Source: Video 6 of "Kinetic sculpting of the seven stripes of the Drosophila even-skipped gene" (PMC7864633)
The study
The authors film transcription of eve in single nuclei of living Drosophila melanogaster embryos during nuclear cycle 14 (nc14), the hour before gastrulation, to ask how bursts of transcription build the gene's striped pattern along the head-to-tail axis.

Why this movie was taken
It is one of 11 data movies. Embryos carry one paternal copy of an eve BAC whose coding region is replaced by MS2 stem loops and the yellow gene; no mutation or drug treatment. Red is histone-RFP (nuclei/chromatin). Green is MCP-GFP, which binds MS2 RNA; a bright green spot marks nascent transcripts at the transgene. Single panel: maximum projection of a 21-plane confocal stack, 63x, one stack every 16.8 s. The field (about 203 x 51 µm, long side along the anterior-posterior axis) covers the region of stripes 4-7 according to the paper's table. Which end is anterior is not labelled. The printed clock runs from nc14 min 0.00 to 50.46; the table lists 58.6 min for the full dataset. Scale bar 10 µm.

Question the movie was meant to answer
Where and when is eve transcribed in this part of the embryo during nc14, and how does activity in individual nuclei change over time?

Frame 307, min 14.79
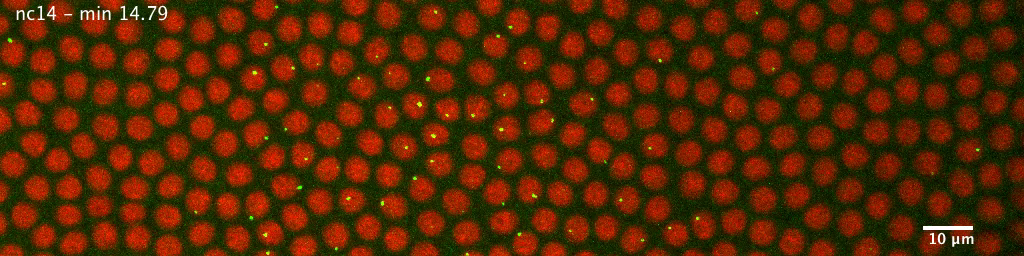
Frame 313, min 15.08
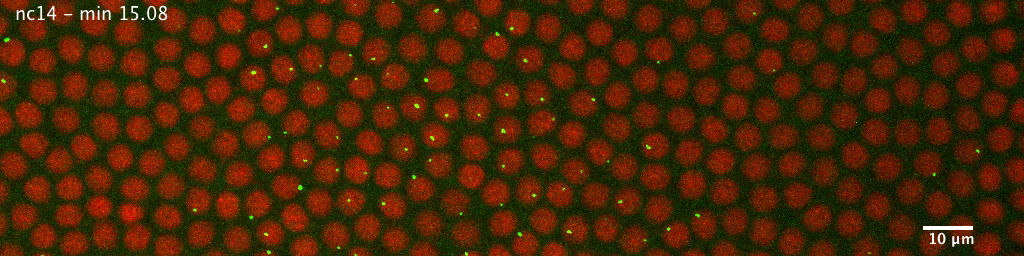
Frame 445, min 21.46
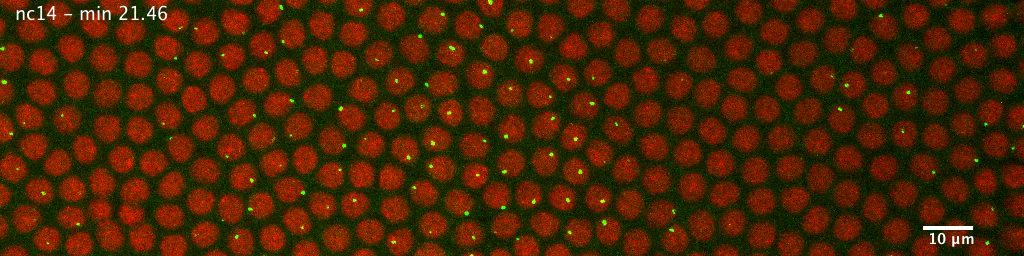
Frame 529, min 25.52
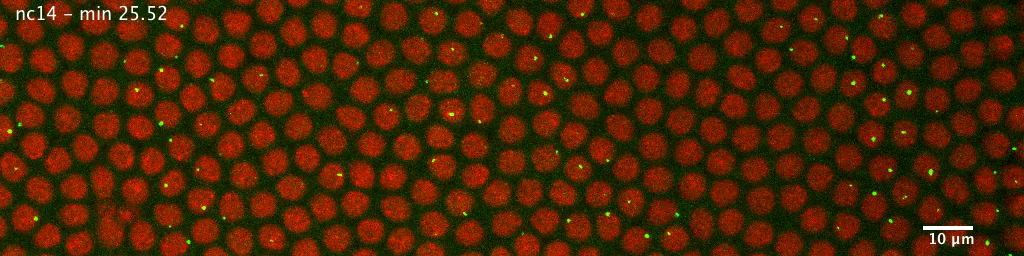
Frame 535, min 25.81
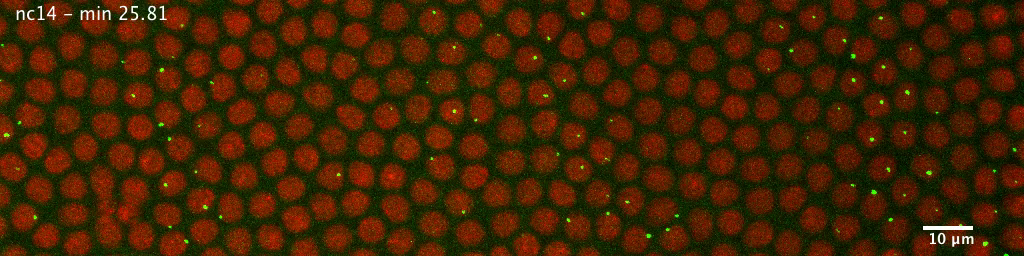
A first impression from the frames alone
The same nuclei fire, fall silent together and restart as stripe 5. Seen: nuclei active at 13-22 min lie in a mostly silent gap at 25.5-28.5 min, and a narrow file emerges inside it by 32.19 min. The earlier tracking found 11 of 16 active file nuclei had this on-off-on history. Inference: an early regulatory input hands over to the stripe 5 enhancer with a silent interval between them. A transient repressor pulse is an alternative. Early broad eve expression followed by refinement is known; a synchronized pause in identified nuclei is a sharper claim.

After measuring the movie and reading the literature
Stripe 5 nuclei transcribe, pause, then restart
In five fly embryos, 108 of 157 nuclei that ended up in eve stripe 5 first transcribed the gene in a broad early band, were silent together for at least 3 minutes, and later restarted in a wave running from the back edge of the stripe to the front.

The first reader saw nuclei between stripe 4 and the mid-field domain fire, fall silent together and restart as stripe 5. The observation is real. The enhancer hand-over proposed to explain it cannot be tested here, because no enhancer was deleted and no repressor was imaged.

In this embryo all 28 nuclei that make up late stripe 5 had transcribed before 21 min, and 27 then went dark for at least 5 min. At 27.5 min 26 of 28 were silent for a shared 3 min, all active before and after. Simulated independent bursting silenced at most 12, and shifting each nucleus's own trace in time at most 18. Neighbouring stripes stay bright in the same frames and looser thresholds keep the gap. Silent nuclei do carry slightly more signal than never-active ones in all five movies, so 'silent' means below detection.

Four of four other embryos repeat it: 20/31, 24/29, 22/34 and 16/35 nuclei, or 108/157 in all. Video 4 is the weak case, only just beyond chance. Anterior stripe 6 shows it too; stripes 4 and 7 do not, but they have little early activity.

'Together' holds for the stop only, which in the main movie falls within an IQR width of 2.2 min with no detectable dependence on position. The restart is a wave from the posterior edge forwards, in five of five movies. Early firing does not mark future stripe 5 nuclei: 98 of 106 neighbours that stay out of the stripe fired early as well. Across movies neither the amount of early firing nor the stop time predicts restart at a given position (pooled p=0.74 and 0.17), though single movies gave nominal correlations.

So the history is best read as two position-dependent programmes crossing the same nuclei. The first shut-off is largely explained elsewhere: an isolated eve 4+6 reporter starts as one domain and is switched off in its middle as Knirps rises (PMC11513125). That the restart is the stripe 5 enhancer, rather than the late element also present on the BAC, is inferred.

The source paper has the core. Its text says stripe 5 emerges last in an area of low activity left by stripes 4 and 6; Figures 3 and 6 plot the gap; Video 17 shows this embryo's cells going on, off and on. What remains new is small: counts, a test against bursting, and the close stop against the swept restart.

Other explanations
1. Chance gaps from independent bursting. For: Video 4 only just exceeds the nulls (19 silent v 18 and 21); in a check, counts of gaps of at least 8 min alone did not exceed the null in Videos 7, 8 and 4. Against: shared-window silence exceeds every Markov run in 5/5 movies and every shift run in 4/5. About 3%.
2. Detection loss or sub-threshold transcription. For: declining green signal, small residual signal in silent nuclei in 5/5 movies. Against: neighbouring stripes bright in the same frames, lower thresholds keep the gap. As full cause about 3%; as incomplete silence it remains open.
3. A repressor pulse acting on the whole locus and then lifted. For: close stop times. Against: restart is swept and confined to a stripe, and Knirps rises steadily. No repressor was imaged here. About 10%.
4. Tracking error: median step 1 px, 99th percentile 3 px, nuclei roughly 30 px apart. About 1%.
5. Restart by the late element, present on the BAC (Figure 1D), rather than the stripe 5 enhancer: a variant of the best explanation that this movie cannot separate, about 10-15% within it.

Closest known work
PMC7864633 (source, opened in passages, figures and Video 17): same gap and same on-off-on sequence displayed; does not count it. Nearest of all.
PMC11513125 (opened in passages): nearest other paper; eve 4+6 reporter shut off at the centre of the Knirps domain, switch-like in single nuclei and reversible. Differs: isolated enhancer, no natural restart as stripe 5.
PMC11627552 (passages): same eve BAC with enhancer deletions at stripes 1-2; cites the Knirps work; passages read do not discuss a stripe 5 pause.
PMC10948998 (passages): eve-MS2 with altered Kruppel dose; stripe 5 shifts; passages read do not discuss a pause.
PMC10373528 (passages): ftz hand-over from zebra to autoregulatory enhancer; no silent interval in what I read.
Lim et al. 2018 was searched for and not found in the open collection, so it is unread.
Left as new: only the counts, the test against bursting, and the close stop versus swept restart.

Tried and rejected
Chance bursting: rejected in four movies by both nulls, weakly in Video 4. Earlier nulls were flawed: a check used an early window overlapping shutdown and its gap counts were not separated from chance in Videos 7, 8 and 4; a check fixed the window at the observed minimum. A check lets the null choose its own window and adds a time-shift null.
Detection loss as the full cause: rejected; weak residual transcription not rejected.
Link between stop and restart times of a nucleus: significant in 2 of 5 movies when the longest gap was picked; with that selection removed and y added it is significant in 1 of 5, pooled p=0.17.
Simultaneous restart: rejected, a sweep in 5 of 5. Video 7 as a duplicate of Video 6: rejected, different pixels.
Missing: enhancer deletions, repressor imaging, raw 3D data.

